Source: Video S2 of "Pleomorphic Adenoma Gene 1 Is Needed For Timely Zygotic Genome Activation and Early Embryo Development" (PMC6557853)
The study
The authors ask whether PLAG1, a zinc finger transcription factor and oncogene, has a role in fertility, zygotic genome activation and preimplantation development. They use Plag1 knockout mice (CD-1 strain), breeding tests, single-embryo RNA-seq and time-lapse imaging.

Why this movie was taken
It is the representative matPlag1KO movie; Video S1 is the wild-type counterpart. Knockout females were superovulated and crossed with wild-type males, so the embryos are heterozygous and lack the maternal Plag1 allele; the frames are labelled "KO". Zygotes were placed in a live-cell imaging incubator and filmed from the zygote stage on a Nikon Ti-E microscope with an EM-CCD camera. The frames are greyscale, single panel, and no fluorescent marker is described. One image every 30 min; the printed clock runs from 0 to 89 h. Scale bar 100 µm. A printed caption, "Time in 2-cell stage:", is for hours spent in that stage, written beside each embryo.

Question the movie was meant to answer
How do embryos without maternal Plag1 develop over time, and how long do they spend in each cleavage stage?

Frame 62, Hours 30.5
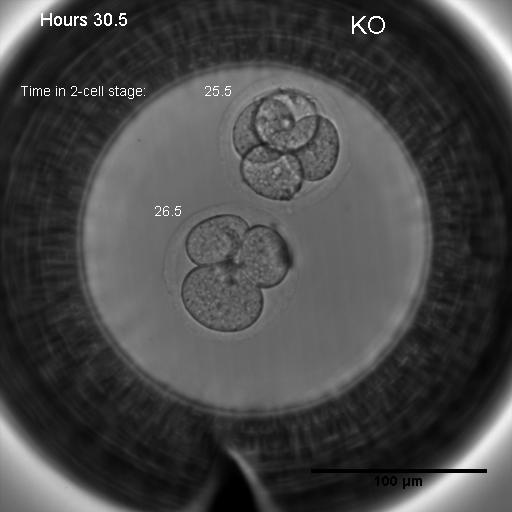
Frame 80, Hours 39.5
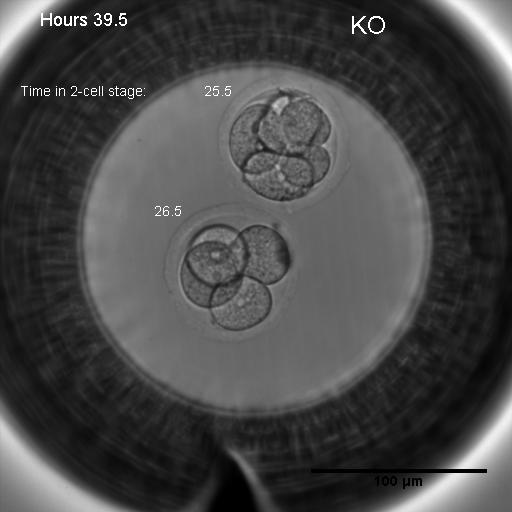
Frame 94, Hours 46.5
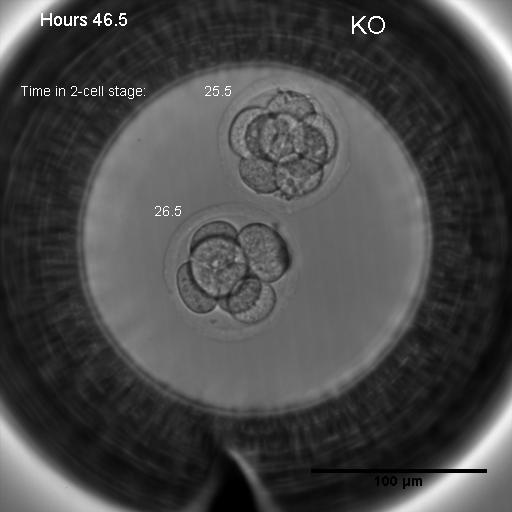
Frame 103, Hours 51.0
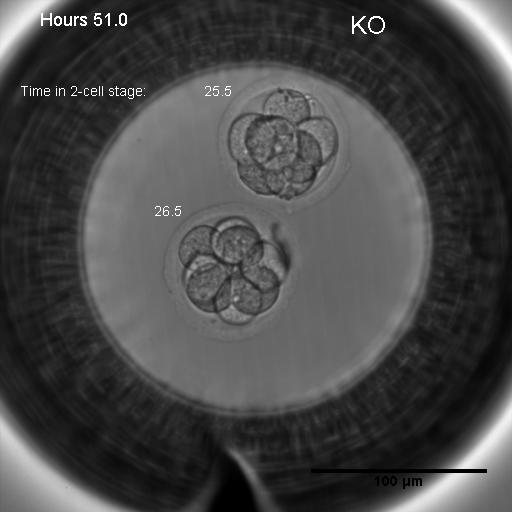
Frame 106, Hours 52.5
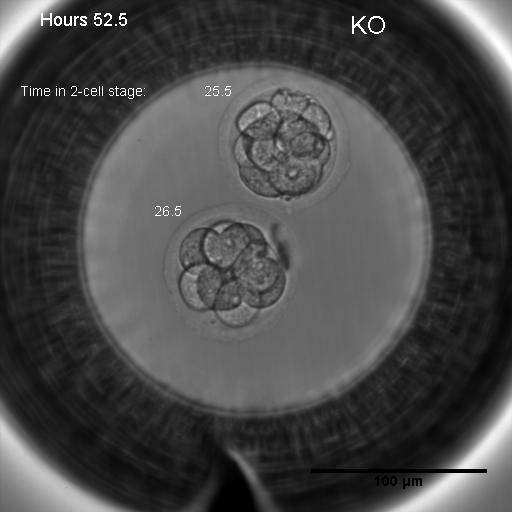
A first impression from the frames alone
Cell-cycle length follows lineage, and division order reverses between sister lineages. Seen: one two-cell blastomere divides by 30.5 h and its sister by 31.0 h. At the next round, the daughters of the later divider split first (by 46.5 h) and the daughters of the earlier divider split last (about 49 and 50 h). Their cycles are therefore about 15-16 h against 18-20 h. Established: division asynchrony is common in mouse embryos. Inference: a heritable difference set in one two-cell blastomere, such as incomplete genome activation, replication stress or aneuploidy, may slow that whole branch. Without maternal PLAG1, uneven genome activation between sisters would be a cell-level version of the proposed delay. Overlapping cells make the parentage likely but not certain.

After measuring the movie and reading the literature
One half of an embryo divides more slowly
In one of two filmed mouse embryos lacking maternal Plag1, both daughters of one two-cell-stage cell took 3 to 4 hours longer to divide than their two cousins, a real but known kind of uneven timing that this movie cannot tie to PLAG1.

What could not be tested comes first. The claim of a heritable fault needs the slow branch to stay slow at the next division; I tried to follow it and could not. The claim about genome activation needs a marker, and the movie has none. The claim about PLAG1 needs many embryos, and there are two of each genotype.

The timing itself is real, in 1 of 2 KO embryos. In the lower embryo the upper-right two-cell blastomere is divided by 30.5 h and the lower-left one by 31.0 h. Both daughters of the lower-left cell are divided by 46.5 h; those of the upper-right cell divide at 49.0 and 50.0 h. The cycles are 15.5 and 15.5 h against 18.5 and 19.5 h.

Parentage was the weak point. The four cells keep their places through interphase. In the overlap, a dark spot fades at frame 91 together with the nucleoli of the other lower-left daughter, while a bright nucleolus stays in the large out-of-focus cell through frame 94. That points to the lower-left daughter as the cell that divided.

'Reversal' overstates the case, since the first lead was a single frame. The robust part is a branch that ran 3 to 4 h slower in one cycle.

The upper KO embryo clusters more weakly (13.0 and 13.5 versus 14.5 and about 15.25 h), and neither of the 2 WT embryos does. Sisters form the fast and slow pairs by chance in one embryo of three, so 2 of 2 has probability 1/9. Overlap makes some third-cycle assignments in the upper KO and lower WT embryos less certain.

Ordinary asynchrony is the most economical reading. A mouse study found a third-cycle CV of at least 0.15 in 7 of 65 embryos, with no correlation between second and third cycles; this embryo has 0.12. Against that, its lineage gap and CV are the largest of the four embryos, so a branch-wide cause remains possible. The slow branch's parent was not itself slow, and unequal size is not supported.

The paper's KO delay lies in the 2-cell stage; 4-cell duration does not differ significantly. The passages, Fig 3 and supplementary legends examined treat whole embryos and do not mention lineage. In human embryos the first divider's daughters are reported to divide first (citing work I did not open); this one embryo runs the other way.

Next step: score sister and cousin cycles in the paper's 53 WT and 75 KO recordings.

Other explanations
(1) A difference carried by the UR two-cell blastomere or arising at its division (aneuploidy, replication stress, uneven cell-cycle protein): about 18%. For: 2 of 2 daughters slow. Against: the parent divided one frame earlier than its sister, and the embryo still forms a blastocyst by 89 h (supplied frames). Needs DNA-damage, ploidy or RNA markers, which the movie does not have. (2) Uneven genome activation from missing maternal PLAG1: about 4%. For: clustering in 2 of 2 KO and 0 of 2 WT. Against: one well each, chance 1/9 for the KO pair and about 0.20 for all four embryos, and no significant 4-cell-stage difference in the paper (14.8 versus 14.3 h). (3) The dark debris touching the right UR daughter: about 2%, because its untouched sister is slower still. (4) Misassigned parentage: about 1% in the lower KO embryo; perhaps 10-15% for the third-cycle assignments in the upper KO and lower WT embryos, because of overlap during division. (5) Unequal cleavage: not supported; the slow lineage is if anything slightly larger.

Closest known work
Nearest opened: PMC9174281 (passages), mouse time-lapse with per-blastomere second, third and fourth durations. Same: asynchronous third cycles within an embryo, suggested to come from fluctuation between blastomeres at the 2- or 4-cell stage. Different: it uses CV, and the parts read give no sister-versus-cousin split. Left as new: the sister-pair arrangement in one maternal Plag1 KO embryo. PMC11151110 (opened in part): human; the larger 2-cell blastomere usually divides first, and it cites Junyent 2024 (not opened) that the first divider's daughters tend to divide first; the lower KO embryo shows the opposite order. PMC5081708 (opened): human blastomere genealogy and unequal cycle lengths. PMC5557898 (passages): mouse 2-cell sisters differ and size does not explain it. PMC5563281 (abstract only): altering Aurora kinase B or C in one 2-cell mouse blastomere changes mitotic timing. PMC7018508 (abstract only): cell-cycle correlations between relatives in cultured cells.

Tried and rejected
Could not be run: following the slow branch into the fourth cleavage to test inheritance (frames 101-124; overlapping cells and compaction), and any test of genome activation, DNA damage or ploidy (no marker). Came out against the claim: WT embryos show no clustering, but the KO-only pattern is within chance (1/9; about 0.20 for all four). Rejected artefacts: splice or focus jump; swap of cells in interphase or at frames 92-94; unequal two-cell size, within a crude segmentation. The jitter test could not have failed and is not counted as support.

